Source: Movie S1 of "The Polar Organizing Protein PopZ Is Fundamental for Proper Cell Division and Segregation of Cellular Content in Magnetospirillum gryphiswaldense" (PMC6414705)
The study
M. gryphiswaldense is a spiral-shaped magnetotactic bacterium that builds a chain of magnetic organelles. The authors study its version of PopZ, known as a polar organizing protein in other alphaproteobacteria, by tagging it, deleting its gene, overproducing it and swapping it with the Caulobacter crescentus version.

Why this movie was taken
It is part of the basic description of the tagged and deletion strains. Live cells of three strains are filmed by time-lapse microscopy: cells making PopZ-GFP from the gene's own chromosomal site and promoter, the wild type, and a strain lacking popZ (ΔpopZ). The strains appear to follow one another, with the name at upper right and time in minutes at upper left; the clock probably restarts for each. In the PopZ-GFP part, green is PopZ-GFP over a grey bright-field image; the ΔpopZ part is bright-field, and the wild-type part probably is too. One second of playback is 105 min for PopZ-GFP and 60 min for the other two. Scale bar 5 µm.

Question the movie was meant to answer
Where is PopZ in the cell as cells grow and divide, and how do growth and division compare in cells with and without popZ?

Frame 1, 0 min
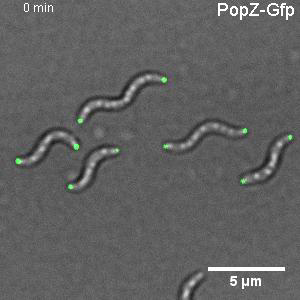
Magnetospirillum gryphiswaldense is a helical alphaproteobacterium that must elongate, copy and segregate its chromosome, and share its magnetosome chain between daughters when it divides at midcell. PopZ is a small protein that self-assembles into a polar matrix. In Caulobacter, that matrix captures ParB bound near the replication origin and recruits other polar proteins. It sits first at the old pole, then also at the new pole as one origin copy crosses the cell. Each division creates a pole that initially lacks this history, so the experiment asks when PopZ reaches new poles here, and whether growth and division suffer without it.

At the start, PopZ-GFP made at native levels is already bipolar: all five whole cells carry a compact focus at each tip, with none at midcell. Both the shortest cell (about 4 µm) and the longest (about 6 µm tip to tip) show this, so bipolarity is not limited to cells near division. The shortest cell has one weaker focus, possibly a younger pole still accumulating PopZ, though pole age is unknown and focus could contribute. The one visible pole of the cell cut off by the field edge shows no detectable focus. No cell is clearly constricting. The bright spots inside the cells are probably storage granules.

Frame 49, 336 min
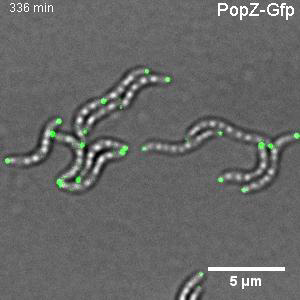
All five whole cells elongate and divide once over this interval, and PopZ builds foci at poles made by division while staying at the old ones. The longest cell is kinked and pinched at midcell by 56 min with no PopZ there. By 112 min its daughters overlap, each with a focus at its new pole. The rightmost cell instead shows a faint internal focus, near where it soon divides, by 112 min. PopZ thus reaches new poles around cell separation, with variable timing. Old foci persist, so new ones probably assemble from diffuse or freshly made protein rather than moving wholesale. The initially unlabelled pole of the cut-off cell later gains a focus, fitting a young pole.

By 336 min, both daughters of the longest cell carry internal foci near midcell, one weak, suggesting a second division is near, roughly 4 to 5 h after the first. Daughters sliding side by side probably reflects growth after separation.

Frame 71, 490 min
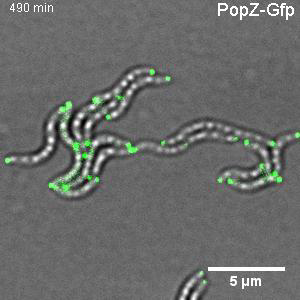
A second round of division is spreading through these lineages, and new poles again acquire PopZ around cell separation. At least five of the roughly ten cells divide, but out of step. The weak internal focus seen earlier in one daughter of the longest cell soon resolves into two, which move apart as the new cells slide past each other, so it marked the future poles. Its sister's internal focus only broadens, without clear separation, so a stronger focus does not mean earlier division.

Both right-hand cells divide by about 450 min, with foci at the new ends. In the crossing cell on the left, the internal focus becomes two foci at about 460 min while the freed upper daughter has swung alongside its neighbour. The two long central cells mainly elongate, deepening their overlap.

Old poles mostly stay labelled, consistent with fresh assembly. The left crossing cell's daughters also show increasing haze, perhaps unassembled PopZ-GFP, although stray light from nearby foci could contribute.

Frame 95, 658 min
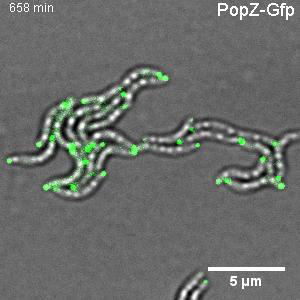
The late dividers in these lineages now complete the second round, and both daughters again gain PopZ at the new poles, though at different stages. In the lower central cell, the internal focus becomes two by 518 min, which then move apart as the daughters slide past each other. The far-left cell shows no clear midcell focus until 630 min; by 658 min it has divided, with PopZ at both new ends. The upper central cell kinks by 630 min without an obvious focus there and has only faint foci at its separated ends at 658 min. PopZ accumulation is thus loosely coupled to separation, before or after it.

The far-left daughters overlap by about 1 µm within 28 min, probably more than growth alone would give, so release of bending or crowding stress may help drive sliding. The right-hand cells mainly elongate. Haze now extends through more of the crowded left cells, perhaps a larger unassembled pool, though stray light remains possible.

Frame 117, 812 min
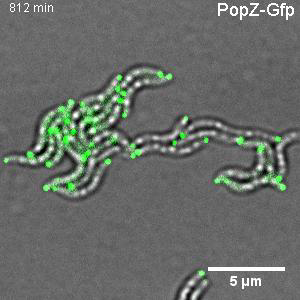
Daughters of the second round are maturing their new poles while the left lineages begin a third round, clearest in the paired upper cells. The upper central daughters, whose new ends carried only faint PopZ at 658 min, slide past each other by 686 min and soon have distinct foci there, supporting continued PopZ accumulation after separation. The far-left daughters also keep sliding, about 0.9 µm further for one labelled end.

In the outer of the paired upper cells, an internal focus resolves into two by about 700 min. These then slip past each other to about 1 µm apart by 812 min as a freed end emerges, so they mark two new poles, some 5 h after this lineage's previous division. Its neighbour gains foci at a similar position from about 672 min and probably also divides. Among the curved left cells, two more compact foci appear by 700 min where there had been only haze, then persist with little separation. They are probably young poles too, but crowding hides those outlines. Broader internal patches nearby may be PopZ gathering before division. Right-hand cells mainly elongate, keeping their polar foci.

Haze intensifies in the left cluster and appears faintly in some less crowded right-hand cells, so a larger unassembled pool becomes more plausible, though out-of-focus light could still contribute.

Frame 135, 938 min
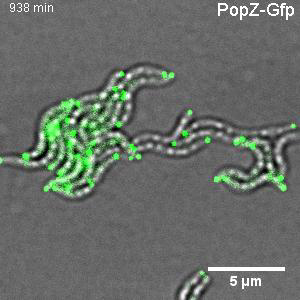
The crowded left lineages keep growing and probably dividing, and the built-up bending stress is partly released as cells fold into one bundle. A cell bridging the upper and lower groups stays nearly straight until 910 min. By 924 min it is gone as a separate strut, and the gap is filled by parallel, curved cells. This closed within 14 min, too fast for growth alone, so a detachment or buckling event probably let the cells pack with their waves in register.

An additional PopZ focus appears by 896 min along the outer curved cells at the bottom of the cluster and persists, probably at a new or future pole. The broad PopZ patch farther left grows brighter, but stacked poles could produce this without more assembly.

Right-hand cells show no clear new division. They elongate and slide, one labelled pole advancing about 1.2 µm beyond its neighbour while keeping its focus, so the polar matrix stays with the pole as it is displaced.

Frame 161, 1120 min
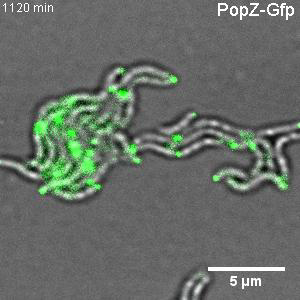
The microcolony keeps growing, mostly by elongation and sliding, but one right-hand cell starts to gather PopZ at midcell. The lower central cell, born when its mother divided near 510 min, pushes its labelled inner pole about 1 µm along its neighbour by 1092 min. From about 1078–1092 min a new focus appears near its middle, well away from any resolved pole, and is distinct by 1106 min. It probably marks the next division site, although no separation is resolved.

This comes some 570 min after the cell's birth, whereas its mother divided about 4 h after her own birth, so the cycle has probably slowed about twofold. Limited nutrients or light stress could explain this. The tip of one of the paired upper cells also draws level with the other.

In the crowded left cluster, the broad PopZ patch resolves into separate bright areas by 1064 min and another forms lower down by 966 min. Sliding and bending that reshuffle stacked poles fit this at least as well as new assembly.

At 1120 min, foci fade at several poles, including the far-left and lower cut-off cells, but internal granules lose contrast too, so defocus is likelier than PopZ disassembly.

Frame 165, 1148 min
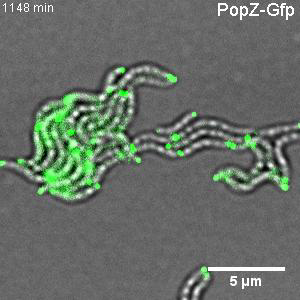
The cells keep their polar PopZ assemblies, and the midcell focus in the lower central right-hand cell strengthens. Visible since about 1092 min, it is compact and bright at 1148 min and lies in the middle of a single continuous cell. PopZ is therefore probably assembling at a future division site before separation, as in the earlier divisions that began with an internal focus. No new ends are resolved yet.

By 1134 min, compact foci are back at the far-left poles and at both neighbouring tips of the lower cut-off cells, just as the internal granules sharpen across the field. This simultaneous recovery in unrelated cells supports the earlier reading that the fading was defocus, not PopZ disassembly and rebuilding. A diffuse patch that becomes a compact focus among the right-hand cells fits the same refocusing.

In the left cluster, cell outlines are now distinct, yet PopZ-GFP haze still follows several curved cell bodies and is far weaker in most right-hand cells. Defocus of the whole field therefore cannot explain it alone. A larger unassembled pool in these crowded cells is plausible, although light from stacked neighbours may still contribute.

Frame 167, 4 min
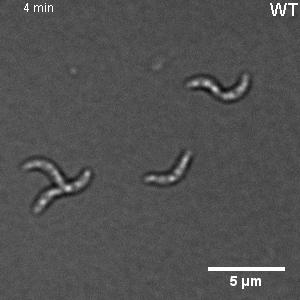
The system now resets to wild-type cells, whose PopZ is native and untagged. These are new cells on a new clock, so nothing here continues from the crowded PopZ-GFP colony. PopZ cannot be seen in this bright-field view, although these cells should have it. They instead provide the growth and division baseline for judging both the tagged strain and ΔpopZ.

Three or four minutes in, probably four cells are present, roughly 3.5 to 5.5 µm along their curves, close to the tagged cells' starting range of 4 to 6 µm. This gives no sign that the tag grossly alters cell size, though the sample is tiny. The longest, S-shaped cell is probably later in its cycle. The central cell bends sharply near its middle, which could be helical shape or an early division kink, and no constriction is clear. At left, one cell's end meets another near its middle, probably simple contact.

Bright internal spots here too show that the granules do not depend on the tag.

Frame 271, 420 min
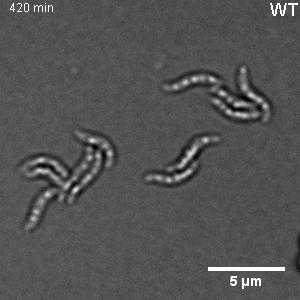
Wild-type cells, with untagged PopZ, grow and divide at a pace close to the tagged strain's: four cells become about twelve in roughly 7 h, a doubling every 4 to 4.5 h. The S-shaped cell and the lower left one divide by 140 min, supporting the idea that the longest cell was late in its cycle. The shorter central cell constricts near its middle by 284 min and has overlapping daughters by 348 min, so its initial bend was probably helical curvature. Four early daughters divide again by 420 min, slightly out of step even between sisters.

Before dividing, several cells fold sharply, as the S-shaped cell's right daughter does by 284 min. Its daughters then overlap by 348 min. In other work on this species, constriction starts on one side and bends the cell, helping split the magnetosome chain. The chain is not visible here, but this folding fits.

Daughters sliding together therefore needs no PopZ tag. Divisions leave similar-sized sisters without obvious minicells, the baseline for ΔpopZ.

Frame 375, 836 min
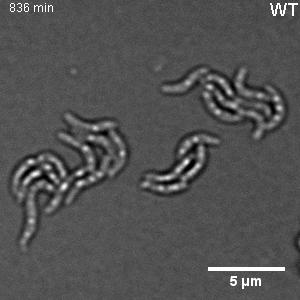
Wild-type cells complete another round of division, then growth slows sharply. Until about 556 min most elongate side by side, while the arched cells of the left group already show breaks near their middles. By 628 min the long cells of the upper group have kinked and split near their middles, leaving roughly twice as many.

In the central pair, both sisters narrow near their middles at about 560–600 min. The upper cell's new ends have parted by about 604 min, whereas the lower cell's stay end to end and slip past each other only near 820 min. With native PopZ, sisters can thus start constriction almost together yet differ by some 200 min in visibly coming apart, so final separation or sliding, not the start of division, is probably what varies here. An inner curved cell of the left group also breaks near 830 min.

After about 700 min the upper group barely moves and the others extend only slowly. Local oxygen or nutrient limitation, or light stress, probably slows biosynthesis, though the frames cannot tell which. Because untagged cells slow too, the late slowdown in the PopZ-GFP strain need not come from the tag.

The resolvable daughters are still similar in size, with no obvious minicells or filaments. ΔpopZ should therefore be compared mainly over the early, fast-growing hours.

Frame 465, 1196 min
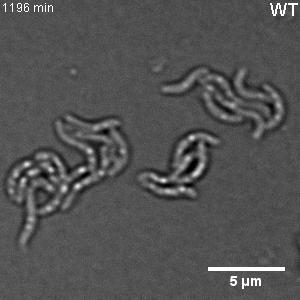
Wild-type growth is now slow and uneven: the upper group has essentially stopped, while the central and left cells still extend a little. In the central group, the lower cell's new end slides out by about 0.8 µm, mostly before 1020 min, so the two halves are now plainly separate. The curved cell above it extends its lower end by roughly 1 µm alongside its neighbour.

In the left cluster, the inner cell that broke near 830 min shows its lower daughter's new end shifting about half a micrometre inward by 956 min. The outermost arched cells, which showed a break by about 600 min, visibly slip past each other only around 990 min. One upper tip swings about 1 µm to meet an adjacent cell and the outer cells bow outward, probably because slow elongation in a crowded bundle bends them. Even without fast growth, separated ends thus keep sliding.

Small molecules diffuse across these few micrometres in seconds, so shared nutrient or oxygen depletion alone poorly explains the contrast between groups; differences in lineage state or light damage may contribute. No new division clearly starts, and no minicells or filaments appear, so slowed wild-type cells do not obviously lose control of division.

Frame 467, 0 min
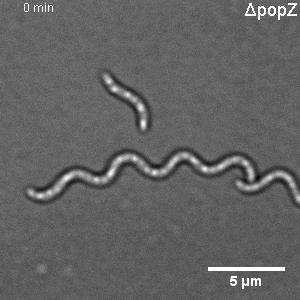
The ΔpopZ cells begin a new series on a restarted clock, and at least one has already grown far past its normal division length. This filament is about 18 µm along its curves, three to four times the wild-type starting length, with no clear constriction. Elongation and helical wall patterning evidently do not need PopZ, since about four even waves run along it at nearly constant width.

Loss of PopZ therefore probably delays or blocks division rather than growth. In Caulobacter, missing PopZ leaves origins untethered and disturbs the MipZ gradients that place the FtsZ ring; a similar fault is plausible here, but neither DNA nor FtsZ is visible. The block is incomplete or variable: the separate cell above is about 4.5 µm long, within the wild-type range. The filament's end overlaps a neighbour cut off by the field edge, either after a recent division or by contact. No minicell is evident, and granules persist without PopZ.

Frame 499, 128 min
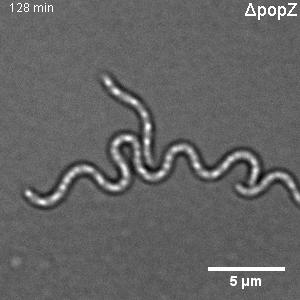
The ΔpopZ cells keep growing at a healthy rate but do not divide, which supports a division fault rather than a growth fault. In 128 min the filament lengthens along its curves from about 18 to 26 µm, and the short cell from about 4.7 to 7 µm. Both gain roughly 45%, equivalent to doubling in about 4 h and close to the early wild-type pace.

The filament's ends barely move apart, so the new length deepens its waves and one folds into a rounded hairpin. Wall is therefore probably inserted along much of the body, while friction or contact holds the ends. Buckling under that compression explains the hairpin best. It starts by 24–40 min, before the short cell touches it near 64 min and slides along its flank.

Wild-type cells also folded before dividing, but this bend shows no pinch. The short cell now exceeds the wild-type starting lengths without clear constriction, though whether its division is delayed remains open.

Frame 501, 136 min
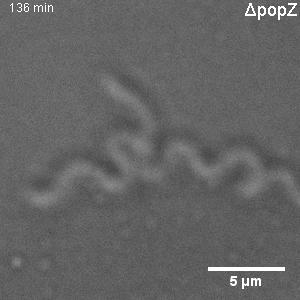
The ΔpopZ cells show no resolvable growth or division in these 8 min. At the earlier pace, the roughly 26 µm filament should add only about 0.6 µm, spread along its whole body, which is too little to measure here. Its waves, the hairpin and the short cell lying against it keep essentially the same layout.

All the cells lose their sharp edges and granules together, so this is defocus rather than lysis or granule breakdown. The apparent gaps where the filament leaves the hairpin, beside the short cell's lower end, should not be read as division: that stretch was continuous and unpinched at 128 min, and overlapping blurred bodies can cancel each other's contrast. A shallow constriction would be hidden at this focus, so the frame neither strengthens nor weakens the case for a division fault without PopZ.

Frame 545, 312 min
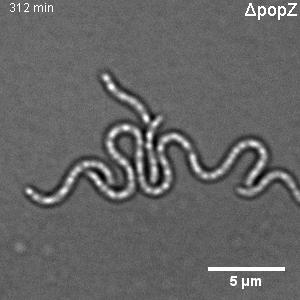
The ΔpopZ cells do divide, so PopZ is not essential for constriction or separation; losing it makes division late and irregular. The filament is continuous at 168 min, confirming that the earlier gaps were defocus. By 200 min it has split near its left end, and the new ends slide past each other by well over 1 µm. This cut leaves a daughter about 7 µm long by 312 min beside a remainder near 30 µm, so only one of several potential sites was used. The division machinery probably assembles too rarely or in poorly chosen places, though chromosomes blocking the other sites is also possible.

The short cell kinks at its middle and separates by about 280–312 min into daughters of about 4 and 4.5 µm, so midcell division remains possible. It started near 4.7 µm, so its division looks late, but its age is unknown. No minicells appear.

The note at 128 min made the fault look too absolute. Combined filament length is now about 38 µm, a doubling time near 6 h against roughly 4 h before, so growth has slowed somewhat.

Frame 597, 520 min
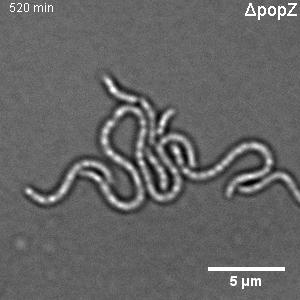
The ΔpopZ filament divides a second time, again far off centre, so division sites without PopZ are used one by one rather than all at once. The constriction, already faintly visible at 312 min on the right arm, deepens by 344 min. By 376 min the new ends are separate, and they then slide past each other by more than 1 µm. At 520 min the daughters measure roughly 27 and 12 µm, so even after this cut the larger piece keeps many unused potential sites. Its loops widen as it elongates.

Growth is now slower and uneven: the filament's two pieces together gained little more than a quarter in 208 min (doubling near 10 h), while the 7 µm left daughter did not measurably lengthen. Uneven chromosome inheritance could explain that, but DNA is not visible.

The lower short daughter shows a gap from 456 min. It may have divided, leaving an outer piece of about 1.6 µm, near minicell size, but crossing cells could hide an intact body. Its sister, grown to about 6 µm, kinks near its middle, possibly before division.

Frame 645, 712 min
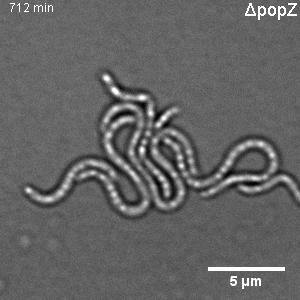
The large ΔpopZ filament divides a third time, less lopsidedly than before. It is continuous at 520 min but separated at its upper bend by 552 min. The new ends then slide past each other by about 2 µm, one curling inside the other, leaving daughters of roughly 13 and 20 µm by 712 min. Both still exceed normal division length and show no clear constriction, so initiating division seems more limiting than finishing it. Missing FtsZ-ring sites or chromosomes in the way could cause this.

Elongation continues unevenly. The right piece grows from about 12 to 16 µm, closing its hairpin into a loop as its free end slides about 1.6 µm, while the left 7 µm daughter again barely lengthens.

The roughly 1.6 µm outer fragment stays separate, shifts independently and hardly grows, strengthening the minicell-like reading; missing DNA would explain this but is unseen. The upper short cell, now nearly 7 µm, bends more sharply without resolved separation.

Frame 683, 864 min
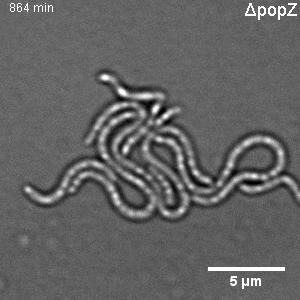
The upper short ΔpopZ cell probably completes a late division close to its middle, so near-midcell division remains possible without PopZ. Its bend sharpens from 712 min. By 840–864 min a gap opens there, and the upper half now overshoots the lower one, which favours separation over a mere fold. The likely daughters are about 4.5 and 3.7 µm, born over 500 min after the previous division, roughly twice the early wild-type interval, although slowed growth contributes.

The three large filament pieces show no new division but keep growing. The right-hand looped piece reaches about 19.5 µm and the inner left piece about 16 µm, each a fifth to a quarter longer than at 712 min (doubling near 8–9 h). Their free ends slide about 1 µm or more along their neighbours, while the right-hand loop widens. Wild-type growth also slowed this late, so the slowdown cannot be assigned to losing PopZ. The abnormal lengths are more telling: slowed wild-type cells did not form filaments. The left 7 µm daughter and small outer fragment remain almost static, consistent with impaired inheritance, but DNA is unseen.

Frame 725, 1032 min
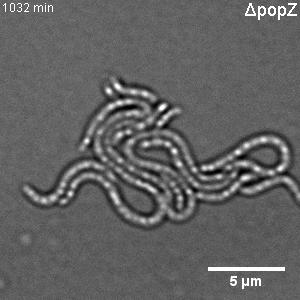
The right-hand ΔpopZ filament, quiet since 376 min, now divides and uses two sites within about an hour. Its lower limb has parted by about 936 min, where the two new ends cross. The upper limb kinks by 952 min and has clearly separated by 976 min. New ends then slide past each other, overlapping by about 2 µm. The likely products are about 8, 12 and 4 µm long, so sites need not be used strictly one by one, as I suggested earlier. Some local change, perhaps chromosomes clearing or enough FtsZ accumulating, may release neighbouring sites together, but neither is visible.

The outer daughter of the upper short cell, probably born near 840 min, folds its outer end back into a tight hairpin between 864 and 936 min. By 944 min the hairpin's apex has faded, leaving a piece of about 1 µm beside a roughly 3 µm remainder. Wild-type cells also folded before dividing, so this could be a second minicell-like product. An apex lifted out of focus would look the same, so separation is not shown. Late growth slowing therefore does not stop division, and its placement without PopZ stays irregular.

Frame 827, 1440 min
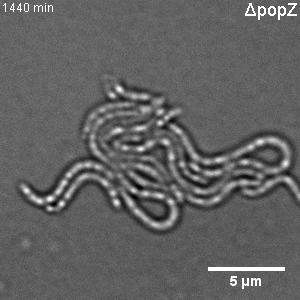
One of the large left-hand ΔpopZ filament pieces, undivided since about 552 min, finally cuts off a daughter roughly 6 µm long. Its outer loop limb carries a small kink from about 1256 min, probably the site of slow constriction, and is still joined at 1352 min. By 1360 min it has parted and the new ends already overlap by about 1 µm; they hardly slide further afterwards. A jump this large within 8 min is far faster than growth, so the bent limb probably sprang back elastically once the last connection gave way. What placed the site remains unseen: FtsZ position and chromosome layout are likely candidates.

Growth and sliding continue: the free end of the right-hand looped cell advances steadily along its neighbours by about 3.5 µm. The small hairpin among the central cells shortens and is gone by 1304 min, through division, or pulling straight as neighbours push; crowding hides which.

At the upper short cell, a faint ghost outline above the folded piece and its remainder is visible by 1168 min while nearby granules stay sharp. It may be the out-of-focus or emptied apex still joining them, which weakens the case for a minicell there. Even after 24 h, several cells remain filamentous, so losing PopZ lastingly disrupts when and where division occurs, without abolishing it.

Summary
PopZ marks the poles of M. gryphiswaldense and is needed for regular division. PopZ-GFP is bipolar in all five whole cells at 0 min. From 56 to 112 min onward, new poles gain foci around separation, sometimes from an internal focus that splits in two (by 518 min in one cell), sometimes only afterward (658–686 min), while old foci mostly persist. Late in the series a midcell focus still forms in a slowly cycling cell (1092–1148 min). Tagged and wild-type cells initially divide about every 4–5 h, close to the 4.4 h reported for this species (PMC5059902). Wild-type cells slow after about 700 min but form no obvious filaments or minicells.

One ΔpopZ cell starts at about 18 µm and reaches about 26 µm by 128 min, elongating at close to wild-type pace. It then divides late and unevenly, by 200, 376 and 552 min; its descendants divide again near 936–976 and 1360 min. Short cells sometimes split near midcell (280–312 min, probably 840–864 min). Several filaments remain at 1440 min. Misplaced FtsZ or poorly segregated chromosomes could explain this, but neither is visible.

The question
The movie answers the localization part clearly for most resolvable cells: PopZ sits at both poles (0 min) and builds at new poles around division (112, 518 and 658–686 min). Whether it arrives before or after separation varies. Crowding prevents reliable tracking on the left by 938 min.

It answers the growth and division part partly. Compared with wild type (420 and 836 min), ΔpopZ cells elongate comparably at first but divide late and often off-centre (128, 312 and 1440 min), so PopZ supports regular division without being essential for it. Few lineages are shown, one already filamentous at the start. Rates, and the cause of the defect, therefore remain unresolved.

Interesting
1. ΔpopZ sister pieces grow unequally: the left daughter stayed near 7 µm from 312 to 864 min, while the right-hand piece grew from about 12 µm (520 min) to 19.5 µm (864 min). Uneven chromosome inheritance is possible. I am confident of the difference, not of its cause. DNA staining with labelled origins would test it.

2. PopZ-GFP haze rises steadily along many cell bodies in the crowded left cluster but stays weak in most right-hand cells (938–1148 min). Crowded or slow-growing cells may hold more unassembled PopZ. Confidence is low to moderate, because stacked cells add stray light. Confocal imaging of separated late-stage cells, with immunoblots for total PopZ and free GFP, would help.

3. New ends slide past each other by 1 µm or more after division, with or without PopZ. One ΔpopZ pair jumped about 1 µm within 8 min (1352–1360 min), far too fast for growth, whereas one wild-type pair took some 200 min from narrowing to slipping apart (about 600–820 min). Release of stored bending stress fits the fast case, growth the slow ones. I am confident of the sliding, less so of its cause. Faster imaging on softer and stiffer gels, with an FtsZ marker, could separate growth from recoil.

